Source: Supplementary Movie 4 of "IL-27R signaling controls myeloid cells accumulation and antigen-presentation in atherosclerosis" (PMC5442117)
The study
The authors compare atherosclerosis-prone Apoe-/- mice with and without the IL-27R gene Il27ra, fed a high-fat Western diet, and examine immune cells in the aortic wall.

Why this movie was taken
It is the IL-27R-deficient condition of a live two-photon assay; Movie S3 is the Apoe-/- CD11c-YFP control. An aorta explanted from an Apoe-/- Il27ra-/- CD11c-YFP mouse (15 or 16 weeks of diet; the paper gives both) was incubated for 12 h with CD4+ T cells from Apoe-/- Il27ra-/- mice fed the diet for 16 weeks, then imaged. No antigen was added. Green: CD11c-YFP+ antigen-presenting cells. Red: SNARF-labelled T cells. Blue: second harmonic signal (collagen). Single panel, maximum projection along z, in the adventitia; overlapping colours may lie at different depths. Frames are about 1 min apart; the printed clock runs from 0 to about 59 min. Scale bar 70, unit not printed (presumably µm).

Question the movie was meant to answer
How do the T cells move in this aortic wall, and do they contact antigen-presenting cells, and for how long?

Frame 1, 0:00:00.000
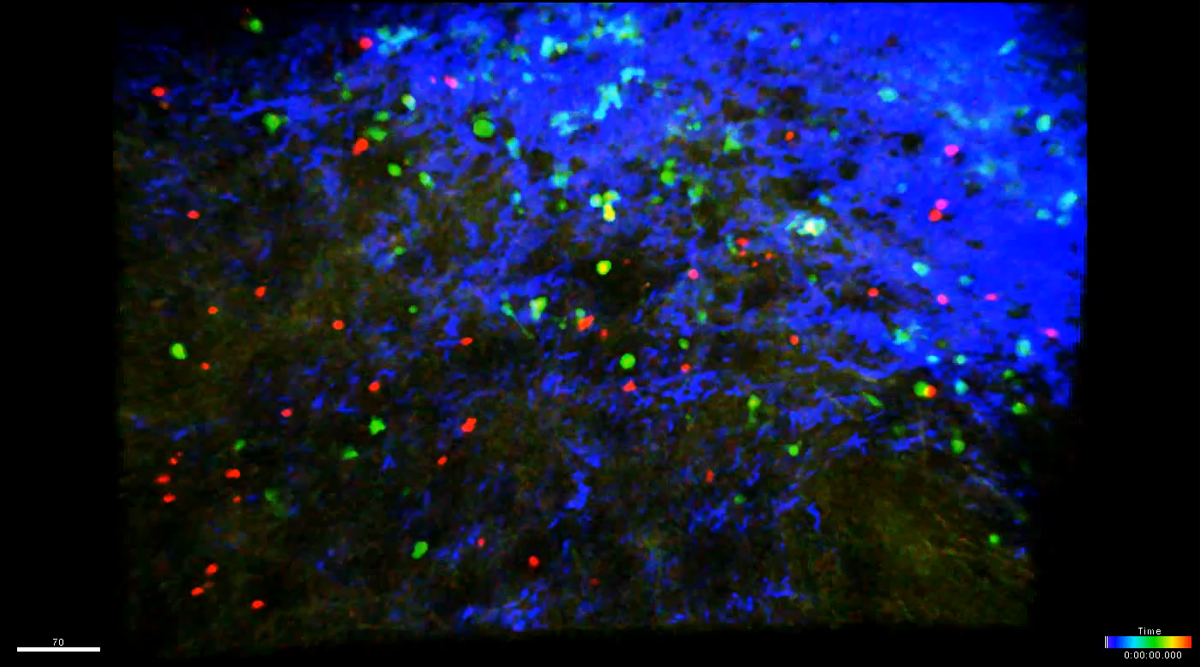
This is the outer wall of an atherosclerotic aorta, where CD4+ T cells that have entered during the 12 h co-incubation share the adventitia with resident or recruited CD11c+ antigen-presenting cells. In other tissues, T cells crawl along matrix and cells, sampling peptide-MHC II; brief touches are typical of scanning, whereas recognition of cognate antigen tends to slow or arrest them, allowing sustained signalling and cytokine production. IL-27 signalling is known to restrain effector T cells, including Th17 responses, and to support IL-10. Here both the T cells and the aorta lack its receptor, so the movie tests their combined behaviour. With no antigen added, stable contacts would have to rely on antigens already in the wall, or on adhesion without recognition.

At the start, several dozen SNARF-labelled T cells are dispersed, mostly singly, through dense and sparse collagen alike. Most are compact, while a few are elongated, perhaps polarised for crawling. The CD11c-YFP+ cells range from rounded to irregular, one extending a thin process, and some cluster within collagen. Several T cells lie beside or overlap them, and a few spots carry both signals; these are candidate contacts, but depth projection could stack separate cells, and dual signal could also mean dye uptake. One frame cannot reveal motility or contact duration.

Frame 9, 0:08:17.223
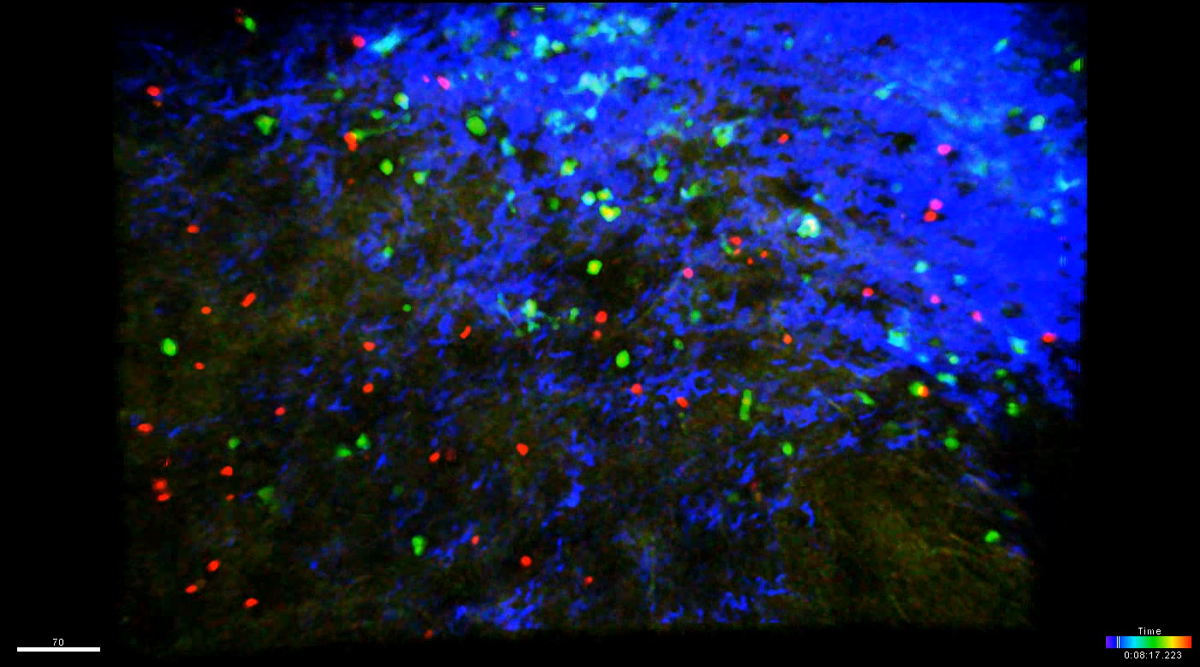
The IL-27R-deficient T cells split into a few crawlers and a near-stationary majority. Once the small shared shift of the whole explant is discounted, roughly four in five stay within about a cell diameter of their starting place. One elongated T cell in the sparse-collagen region instead travels roughly 50 µm, mostly in the first few minutes, then slows and rounds up. Another creeps about 30 µm through collagen, changing direction. Such stop-and-go movement suggests active actomyosin-driven crawling rather than drift.

Contacts also differ in duration. A polarised T cell overlapping a small CD11c-YFP+ cell rounds up and separates within about 3 min, consistent with brief scanning. Another T cell stays paired with a CD11c+ cell beside the dense collagen throughout these 8 min; recognition of wall antigen, adhesion or stacking in depth could explain it. A new pairing also forms: an elongated CD11c+ cell starts a few µm from a nearly stationary T cell, reaches it within about 2 min and then overlaps it, trailing a long process. Here the antigen-presenting cell closes the distance. Other CD11c+ cells reshape almost in place, probably probing their surroundings.

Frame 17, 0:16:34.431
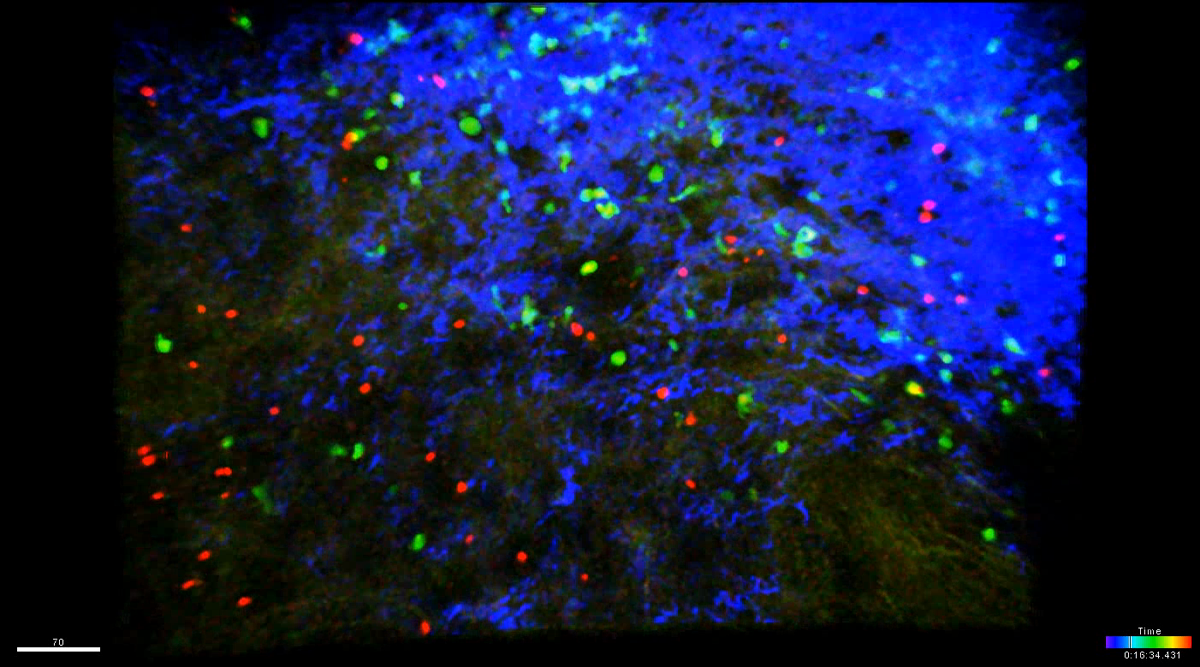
The motile IL-27R-deficient T cells keep patrolling in bouts, while stable pairings persist elsewhere in the wall. One T cell in sparse collagen covers roughly 50-60 µm, at about 7 µm/min. Another slides 25-30 µm along collagen, stretching as it advances and then rounding, while its neighbour turns sharply, so fibres may guide crawling without fixing its direction. Two further T cells meet briefly and partly separate; the larger then stops close to a CD11c+ cell, too recently to call a contact.

The pair beside the dense collagen has now overlapped for about 16 min, and its signals coincide more fully. A crescent-shaped CD11c+ cell also hugs a T cell throughout these 8 min, and the CD11c+ cell that reached its T cell early in the movie still overlaps it, drawing in its long process. Such persistence outlasts the earlier brief scan and fits recognition of wall antigen, although adhesion or depth overlap remains possible. Elsewhere, one elongated CD11c+ cell becomes more compact while another stretches thin, so these cells too are remodelling their cytoskeleton, probably to probe their surroundings.

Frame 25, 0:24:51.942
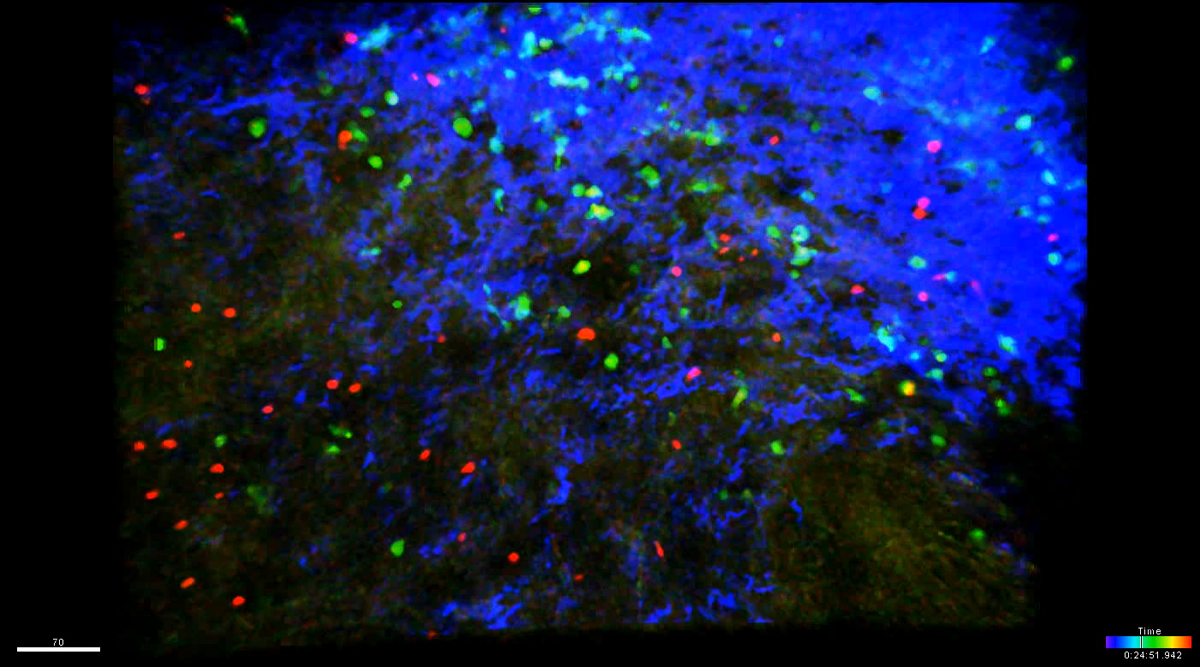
The IL-27R-deficient T cells switch between pausing and crawling, so a resting T cell is not necessarily an arrested one. One T cell in sparse collagen travels roughly 60 µm, about 7 µm/min, and becomes elongated. Another backs away slightly, turns, then follows a collagen band for about 30 µm, again suggesting that fibres bias its route. Even within the densest collagen a T cell crawls about 30 µm past a CD11c-YFP+ cell, so dense matrix does not exclude movement.

T cells also meet one another. The larger cell that had stopped near a CD11c+ cell moves off it and joins its T-cell neighbour within about 3 min, so that approach to the antigen-presenting cell was transient. Elsewhere, a close T-cell pair splits as one member moves about 25 µm away.

The T cell–CD11c+ pair beside the dense collagen persists to about 25 min. The crescent-shaped CD11c+ cell has abutted its T cell since the start, and the CD11c+ cell that reached its T cell at about 2 min still touches it. Durable pairing amid ongoing motility argues against general loss of T-cell viability, but does not distinguish antigen recognition from adhesion or depth overlap.

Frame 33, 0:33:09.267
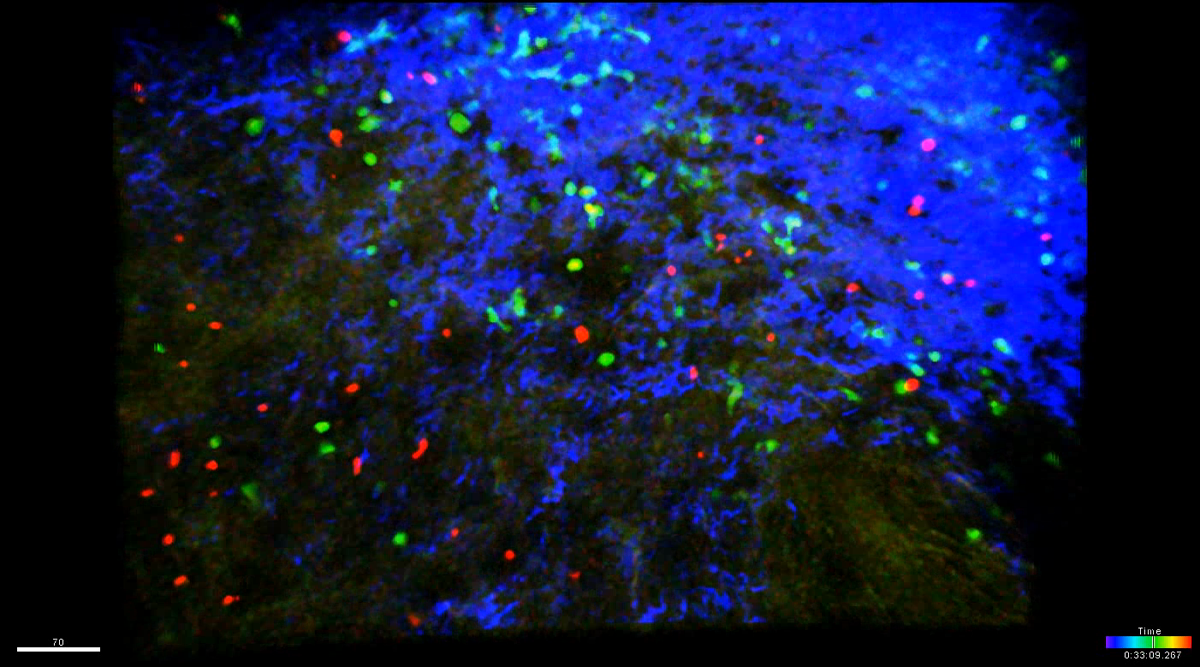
The IL-27R-deficient T cells still crawl vigorously, and one now stops at an antigen-presenting cell. In sparse collagen a T cell leaves its neighbour and travels about 70 µm at 8–9 µm/min, passing close beside two CD11c-YFP+ cells and moving on within about 2–3 min, which fits brief scanning. In the densest collagen two crawling T cells converge on one CD11c+ cell at about 28–30 min. One moves away while the other stops and overlaps the CD11c+ cell, so there arrival is followed by retention, as expected of recognition or strong adhesion. Elsewhere a T cell loops outward, turns back and joins an almost stationary T cell, and the earlier T-cell pair partly separates and then remerges.

The pair beside the dense collagen persists to about 33 min, but its T cell now lies to one side of the CD11c+ cell, which favours two distinct cells over one dual-labelled cell. The crescent-shaped CD11c+ cell still abuts its T cell. By contrast, the CD11c+ cell that engaged a T cell at about 2 min lets go at about 29–30 min and withdraws, leaving a gap of about 14 µm while the T cell stays put. That contact of about 27 min was both started and ended by the antigen-presenting cell's movement.

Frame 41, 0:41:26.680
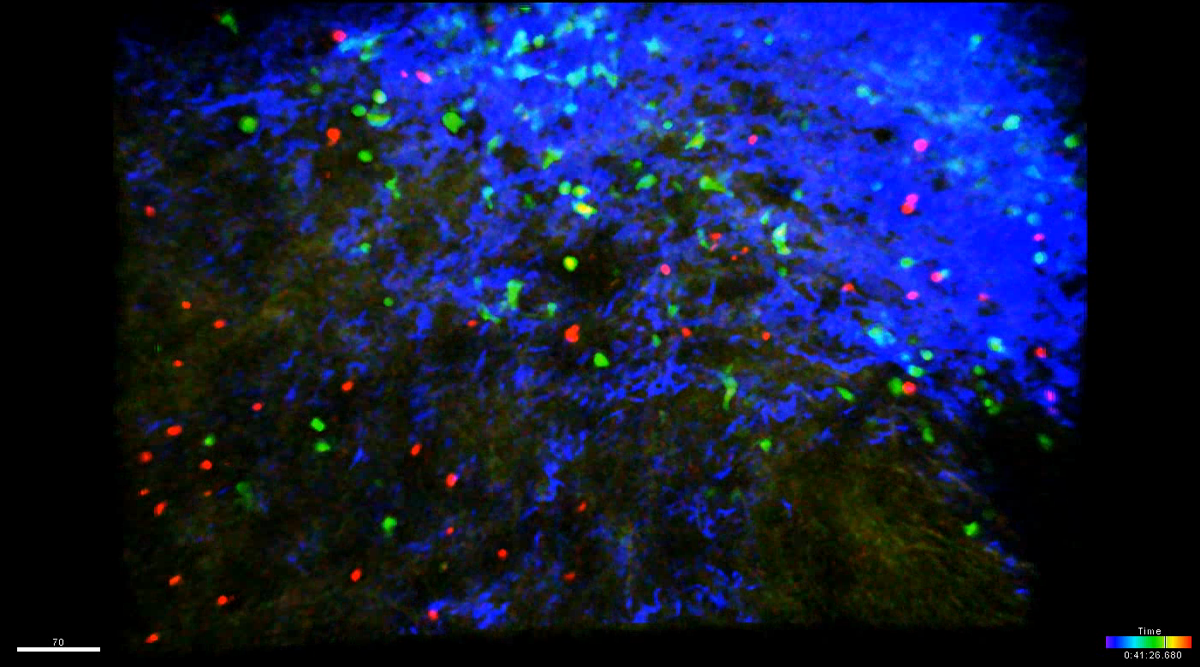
The IL-27R-deficient T cells keep alternating between search and prolonged attachment, and one shows a complete brief encounter. This T cell crawls about 25 µm through sparse collagen, slows beside a small CD11c-YFP+ cell for about 2 min, then turns away and advances again. That fits scanning without a stop signal, though projection leaves true membrane contact unproven. A neighbouring T cell creeps a similar distance, while one farther off, followed minute by minute, covers some 90 µm (about 11 µm/min), the fastest sustained run so far.

An elongated T-cell profile resolves into two T cells, one moving off about 30 µm, so it was probably two overlapping cells.

The pair beside the dense collagen still abuts at about 41 min, side by side, consistent with durable adhesion or recognition of wall antigen. The T cell that stopped in the densest collagen also stays on its CD11c+ cell, about 12 min after arriving, while the other T cell that had reached that spot crawls away through the collagen. By contrast, a rounded dual-signal cell keeps both signals coincident, so dye uptake by a CD11c+ cell is as plausible there as contact. Nearby CD11c+ cells stretch and retract in place, probably probing.

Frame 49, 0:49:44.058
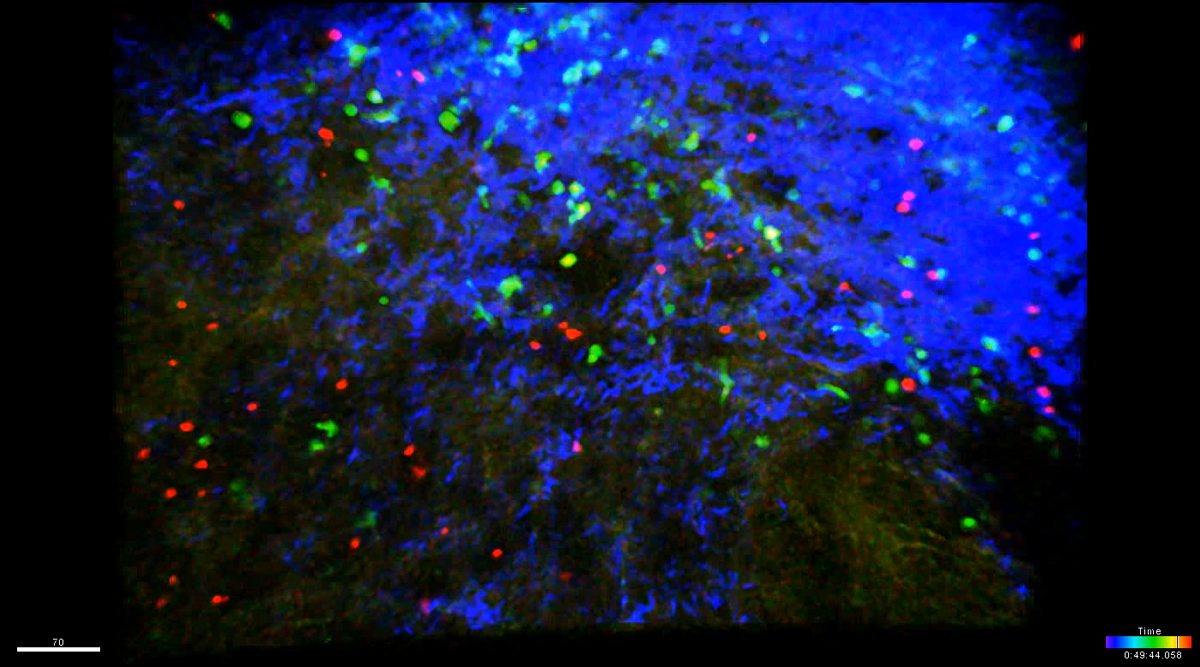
The IL-27R-deficient T cells keep scanning and still leave antigen-presenting cells quickly. One T cell pauses against the edge of an irregular, process-bearing CD11c-YFP+ cell for only a minute or two, turns, then crawls clear, about 60 µm in all. Such a fast release suggests that it received no lasting stop signal there. Another T cell moves roughly 50 µm along an isolated collagen tract, which again suggests guidance by matrix. The large T-cell body elongates and resolves into two adjoining cells, so this repeatedly merging pair stays together without fusing into a fixed cluster. A third T cell creeps up to a resting neighbour.

The long-lived pair beside the dense collagen now comes apart: a gap opens at about 45 min, reaches about 5 µm and narrows to 2–3 µm by nearly 50 min. Apparent contact therefore lasted at least 44 min before loosening. The T cell that stopped in the densest collagen is still attached after about 20 min. The rounded dual-signal cell still keeps both signals coincident, continuing to favour dye uptake. CD11c+ cells mostly remodel in place, one spreading several short processes.

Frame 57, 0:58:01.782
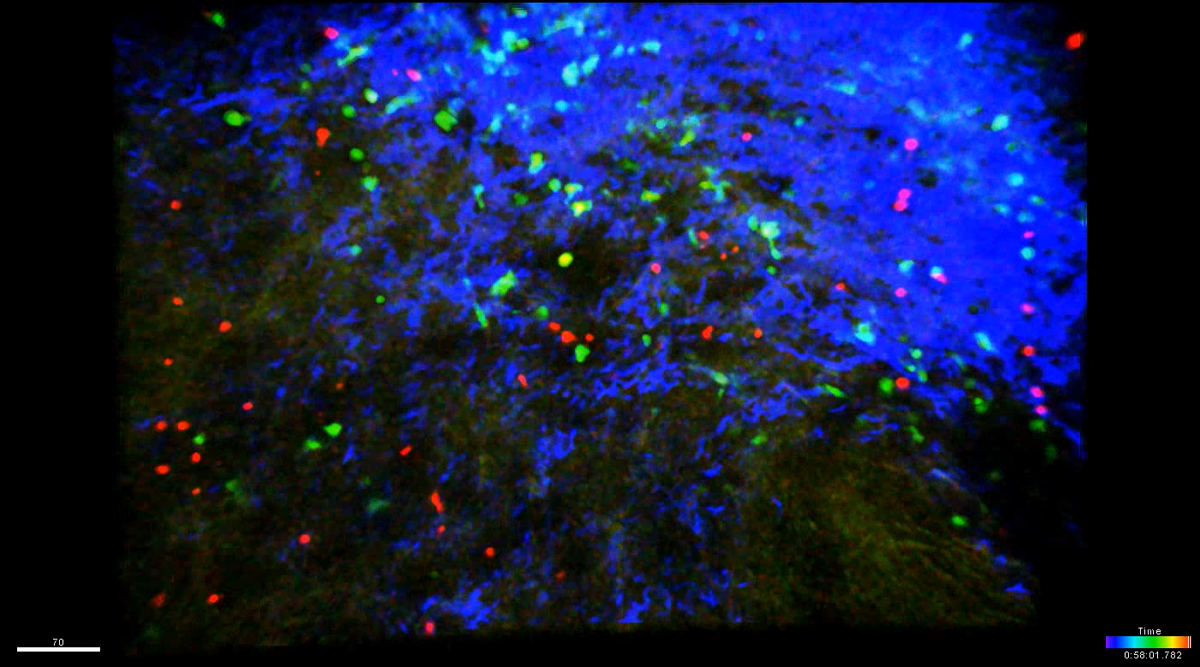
The IL-27R-deficient T cells end the hour still mixing active search with persistent pairing. A T cell beside the repeatedly merging pair crawls under it, stretches against the neighbouring CD11c-YFP+ cell for a minute or two, then slides past and stops on the far side, about 50 µm from its start. The CD11c+ cell itself shifts several µm toward the pair, so a loose cluster forms. This could reflect local chemokine or adhesive cues, but is too recent to indicate recognition.

The T cell on the isolated collagen tract crosses into sparse matrix, advancing about 70 µm before slowing, so collagen is not its only substrate. Another elongates as it leaves a neighbour, while one settles beside a resting T cell.

The pair near the dense collagen stays close at 58 min, but a gap of about 2 µm persists without closing, so firm contact has not visibly resumed. The T cell in the densest collagen is still on its CD11c+ cell after almost 30 min and now shifts around it, which suggests a mobile but durable attachment. Cognate recognition, adhesion and depth overlap remain possible, and the receptor's effect needs the control movie.

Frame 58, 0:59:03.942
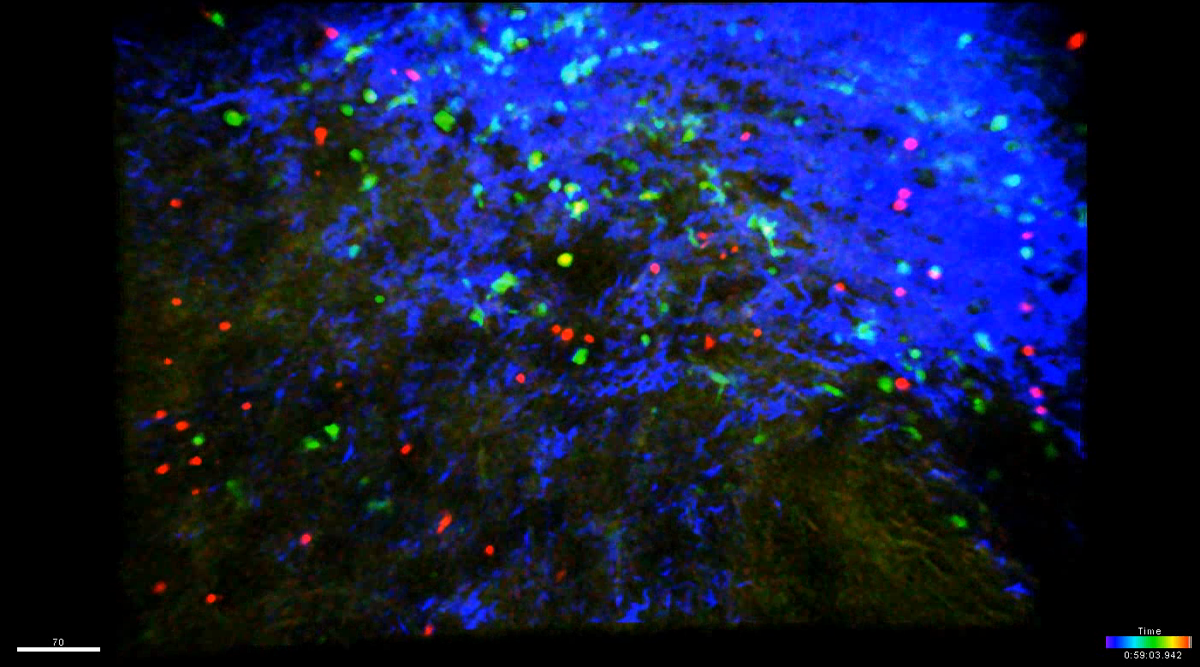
Over this last minute the IL-27R-deficient T cells stay active, but mostly by changing shape and taking short steps. In sparse matrix, one elongated T cell advances about 20 µm, tilting as it reaches the small T cell ahead. Only one elongated profile is now resolved there, so the two probably overlap or touch. A T cell near the collagen bands rounds up almost in place, probably pausing, while two others shift about 10 µm.

In the loose cluster, the CD11c-YFP+ cell smooths its outline and a gap of a few µm opens between it and the larger T cell, so the grouping has not so far produced a lasting contact. A nearby elongated CD11c+ cell becomes more compact, still remodelling in place.

The pair beside the dense collagen remains side by side at 59 min, separated by about 2 µm. The T cell in the densest collagen still overlaps its CD11c+ cell, and the crescent-shaped CD11c+ cell still abuts its T cell. Encounters of minutes and pairings of half an hour or more thus coexist here without added antigen, but proximity alone cannot prove recognition.

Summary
In this adventitia, IL-27R-deficient CD4+ T cells share collagen-rich tissue with CD11c-YFP+ antigen-presenting cells. Elsewhere, T cells search by crawling and pause when receptor or adhesive signals hold them, although T cells also pause spontaneously without antigen or cell contact (PMC5747518). Here, after discounting the slow shared shift of the explant, a minority of T cells crawled in bouts and many barely moved. From the first minutes, crawlers stretched, turned and rounded up, sometimes following collagen. Bouts averaged roughly 7–9 µm/min and once about 11, if the bar is in µm. Some resting cells later moved, so pausing was reversible.

Several T cells met CD11c+ cells for 1–3 min and left, including around 33, 41 and 50 min. Other pairings lasted. One beside dense collagen overlapped or abutted from 0 to about 44 min, then stayed a few µm apart. A CD11c+ cell reached a stationary T cell at about 2 min and withdrew at about 29–30 min. In the densest collagen a crawling T cell stopped at a CD11c+ cell at about 29 min and stayed to the end. A crescent-shaped CD11c+ cell abutted a T cell throughout. CD11c+ cells mostly reshaped in place. Search and retention coexisted throughout.

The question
The movie answers partly. T cells move heterogeneously: intermittent crawling by some, near-immobility in many. They come close to CD11c+ cells for either 1–3 min or tens of minutes: at least 44, about 27, at least 30 and at least 59 min in the four longest pairings described. Both partners can act: one contact began with a T cell's arrival, another began and ended with movement of the CD11c+ cell. True membrane contact is unproven in projection, durations of pairs present at the start or end are minimum values, and recognition is not measured. One movie cannot show what IL-27R loss changes. Movie S3 also contains crawlers, near-stationary T cells and a T cell that remains among CD11c+ cells to the end, but with far fewer T cells (about 13 per frame against nearly 50), so a difference cannot be judged by eye. Its legend also lists Il27ra-/- T cells, so the comparison would test the receptor in the wall rather than in the T cells.

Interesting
1. T cells in dense collagen tend to move less, but are not fixed. Their median step is about 0.5 µm/min against 1.1 in the sparsest matrix, yet 4 of 13 tracks there, perhaps only two or three cells, range over 20–70 µm. Dense matrix may slow cells, or more of them may be retained or less viable. I am moderately sure of the trend, unsure of the cause. Three-dimensional tracking against local collagen signal, a viability dye and mild collagenase would test it.

2. Two T cells in dense collagen stay adjacent from 0 to 59 min, while another T-cell pair repeatedly merges and separates. This could reflect adhesion, recent division or chance confinement. Persistence is clear; contact is only moderately certain. Z-stacks, LFA-1/ICAM-1 blockade and differently labelled T cells would separate these possibilities.

3. A rounded cell keeps SNARF and CD11c-YFP signals coincident throughout the hour, at nearly equal strength, whereas most similarly bright CD11c+ cells show less than about half as much SNARF-channel signal. That argues against simple bleed-through, although display saturation limits the comparison. It probably took up dye or T-cell material, but stable stacking, autofluorescence or a CD11c-expressing T cell remain possible. My confidence in uptake is moderate. Single-colour controls, optical sections and transfer of genetically labelled T cells would test it.

